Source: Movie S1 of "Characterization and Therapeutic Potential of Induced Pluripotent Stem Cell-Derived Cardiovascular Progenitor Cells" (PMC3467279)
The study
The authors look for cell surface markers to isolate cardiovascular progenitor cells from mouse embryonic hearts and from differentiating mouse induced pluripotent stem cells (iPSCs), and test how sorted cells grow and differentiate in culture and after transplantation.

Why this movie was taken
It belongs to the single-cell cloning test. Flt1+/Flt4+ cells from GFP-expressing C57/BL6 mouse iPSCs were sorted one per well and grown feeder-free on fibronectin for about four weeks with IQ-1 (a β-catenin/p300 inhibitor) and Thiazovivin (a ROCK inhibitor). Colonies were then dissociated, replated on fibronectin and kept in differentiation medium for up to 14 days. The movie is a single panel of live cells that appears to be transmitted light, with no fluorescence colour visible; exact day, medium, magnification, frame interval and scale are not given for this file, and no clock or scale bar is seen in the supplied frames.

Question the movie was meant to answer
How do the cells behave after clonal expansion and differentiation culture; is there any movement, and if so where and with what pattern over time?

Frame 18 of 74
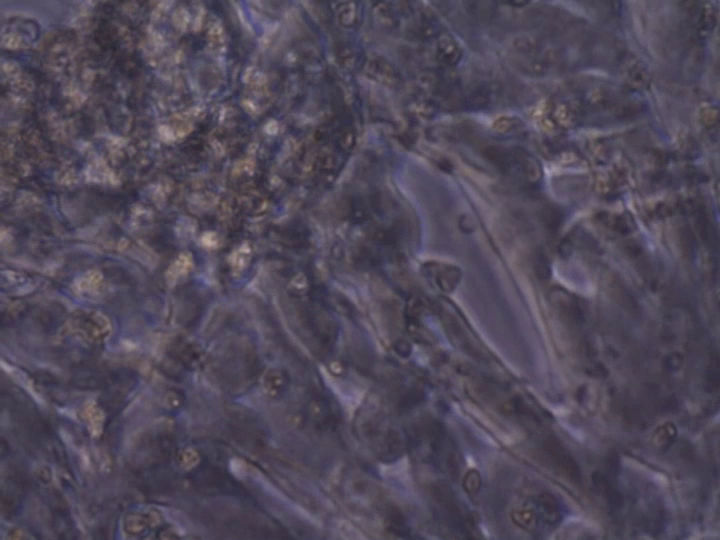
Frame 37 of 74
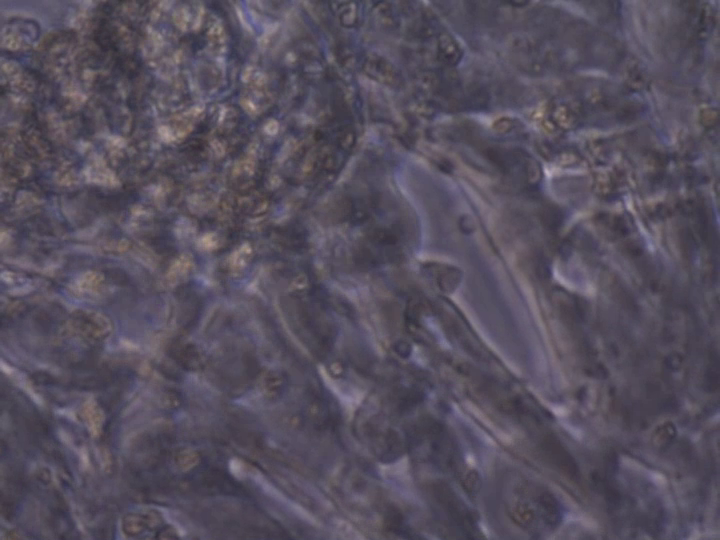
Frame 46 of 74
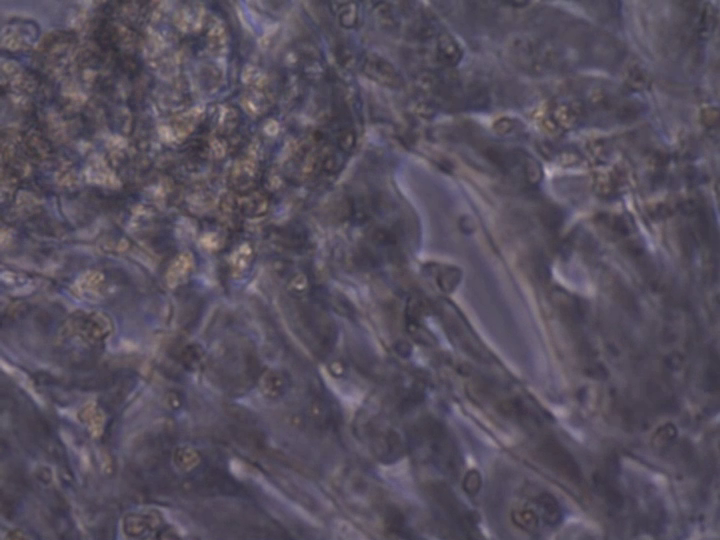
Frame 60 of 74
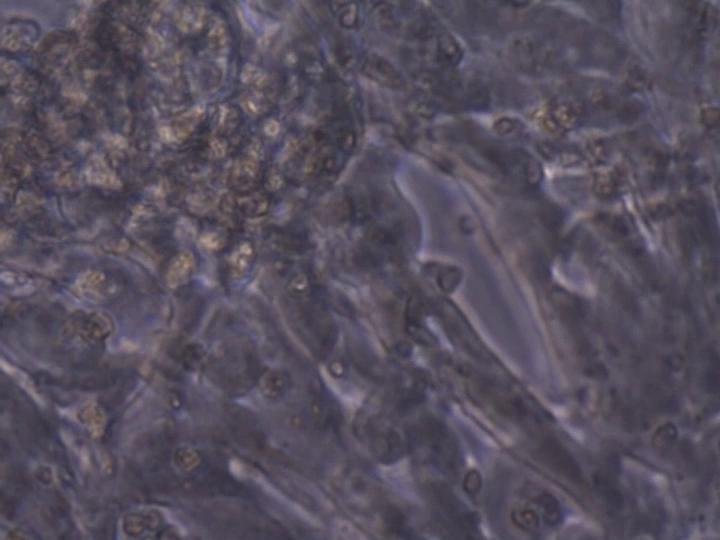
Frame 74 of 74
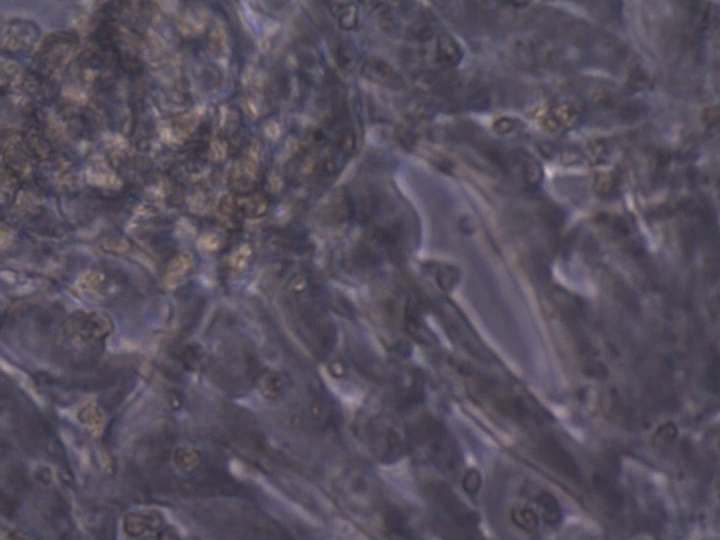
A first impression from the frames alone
One beat is missing everywhere, and the gap is almost exactly two periods. Seen: onsets in the kymograph fall near frames 8, 16, 23, 30, 37, 44, then 58, 65 and 72. The interval is 7 or 8 frames, except for one of 14. No partial inward movement shows near frame 51, when a beat was due. Notes made during the movie record the sheet across the clear area as silent in the same gap. Inference: a gap of two periods followed by the old rhythm suggests that a pacemaker kept firing while its impulse failed to leave or to excite the patch (exit block or 2:1 conduction failure). A pacemaker that itself paused could land on this length by chance. From other work, cultured heart-cell layers can pause irregularly, but an all-or-none dropped beat in clone-derived cells would point to a weakly coupled pacemaker. The pause occurs only once.

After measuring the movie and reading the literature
One heartbeat skipped in a dish, rhythm kept
A patch of stem-cell-derived heart muscle in a dish skips one of nine expected beats and resumes close to its old schedule, but one skip filmed without electrical signals cannot show whether the beat's signal was blocked or never fired.

In one filmed colony of heart muscle from mouse iPSC-derived progenitors, one of nine expected beats is missing. The cause cannot be tested here: there is one pause, no electrical or calcium signal, no timestamps and no second movie.

The skip itself is sound. Beats begin at frames 8, 16, 23, 30, 37, 44, 58, 65 and 72. Seven ordinary intervals average 7.18 frames (SD 0.41); the gap is 14.02, or 1.95 periods. Measured separately, seven regions agree on 14.02-14.04 frames.

Nothing contracted when the beat was due. With a baseline that excludes frames 50-53, those frames stay within 1% of the frame-59 beat pattern, while a 3% beat added by computer is recovered. The broad cell, which moves 5-7 pixels in a beat, creeps 0.1 pixel or less per frame. The recording probably ran on: no frame repeats, slow drift continues and image difference grows with elapsed frames, though less quickly than in other rests. Losing frames would shorten a gap. Uneven capture or a careful insert remains possible.

The first reader proposed a pacemaker that kept firing while its impulse failed to reach the patch. Two periods is favoured about 4:1 over an arbitrary pause of 1.5-2.5 periods, and the next beat has the same size and regional order. Against this, the gap is 12-14% longer than twice the interval just before it, and later beats arrive 0.4-0.65 frame earlier than the pre-gap beats predict. Classical Wenckebach is not met. A source that missed a cycle but kept time would look the same, and a chance pause lands this near a multiple about one time in ten. I give block 35%, chance pause 35%, a skipped cycle in the source 20%, and contraction failure or artefact 10%. These weights are inference.

The paper says only that beating colonies appeared at day 13 and does not identify the clones filmed. Figures 3, 4, 6 and S2 plot no rhythm. The nearest opened paper, PMC9541716, shows an isolated long pause in murine cultures; PMC8802108 counts extreme intervals, even in controls; PMC4585316 saw slow conduction but no block in mouse stem-cell-derived strands. What is left as new is one nearly two-period skip in a steady rhythm, in these particular cells. It is real, ordinary in kind and unexplained; longer timed recordings with calcium imaging would decide.

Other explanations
1. Pacemaker pause of arbitrary length that happened to be near two periods: about 35%. For: isolated long pauses occur in murine cultures (PMC9541716); chance of landing this close to a multiple is about 10%; gap is 2.12-2.14 times the last interval. Against: close to two mean periods.
2. Sub-threshold cycle in the pacemaker itself, timing kept: about 20%. Predicts the same movie as block; cannot be separated here.
3. Electrical beat without contraction: about 5%. For: only motion was recorded. Against: no shortening above about 3% anywhere and no larger next beat.
4. Edit, freeze or uneven frame timing: about 5%. Against: no duplicates, continuing drift, difference growing with lag; dropped frames would shorten a gap. For: no timestamps; image change is slower in the gap than in other rests.
5. Beat hidden between frames: rejected at an even frame rate, since the other nine beats each fill two or three frames.

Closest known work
Nearest opened: PMC9541716 (passages): murine cardiomyocyte cultures, irregular beating with an isolated long pause (6.07 s). Same: spontaneous isolated pause. Differs: electrodes, primary cells, irregular rhythm, no two-period claim in passages read. Left as new: one near-two-period skip in a steady rhythm, in progenitor-derived cells.
PMC8802108 (passages): extreme intervals counted in human stem-cell-derived and HL-1 cells, controls included; no multiples test in passages read.
PMC4585316 (passages): mouse stem-cell-derived strands, slow uneven conduction, no block observed.
PMC4337365 (passages): review linking exit block with sinus pauses; whole node.
PMC6773847 (passages): beat-rate variability in stem-cell-derived cells; no skip in passages read.
PMC8178324 (passages): interval synchrony in clusters; no skipped beat found.
PMC8069964 (word search gave no match).
PMC12905712 (search result only): SA Wenckebach pattern, not met here.
From memory, untested: Igelmund et al. 1999, propagation failures in mouse ES-derived cardiomyocytes, probably closest; search 21 did not return it.

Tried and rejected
Duplicate or frozen frames: none identical. Hidden twitch near frame 51: none above about 3%, with a 3% injection recovered; also checks. A few tiles in a check have ratios near 1, but against tiles that barely move in a beat, and frames 51-52 do not stand out. Classical Wenckebach: not met. New pacemaker after the gap: regional order unchanged. Post-pause strengthening: none. Regional fit dependence: seven regions agree. First registration failed on an argument, redone. Brightness ramp ends near frame 37, before the gap.

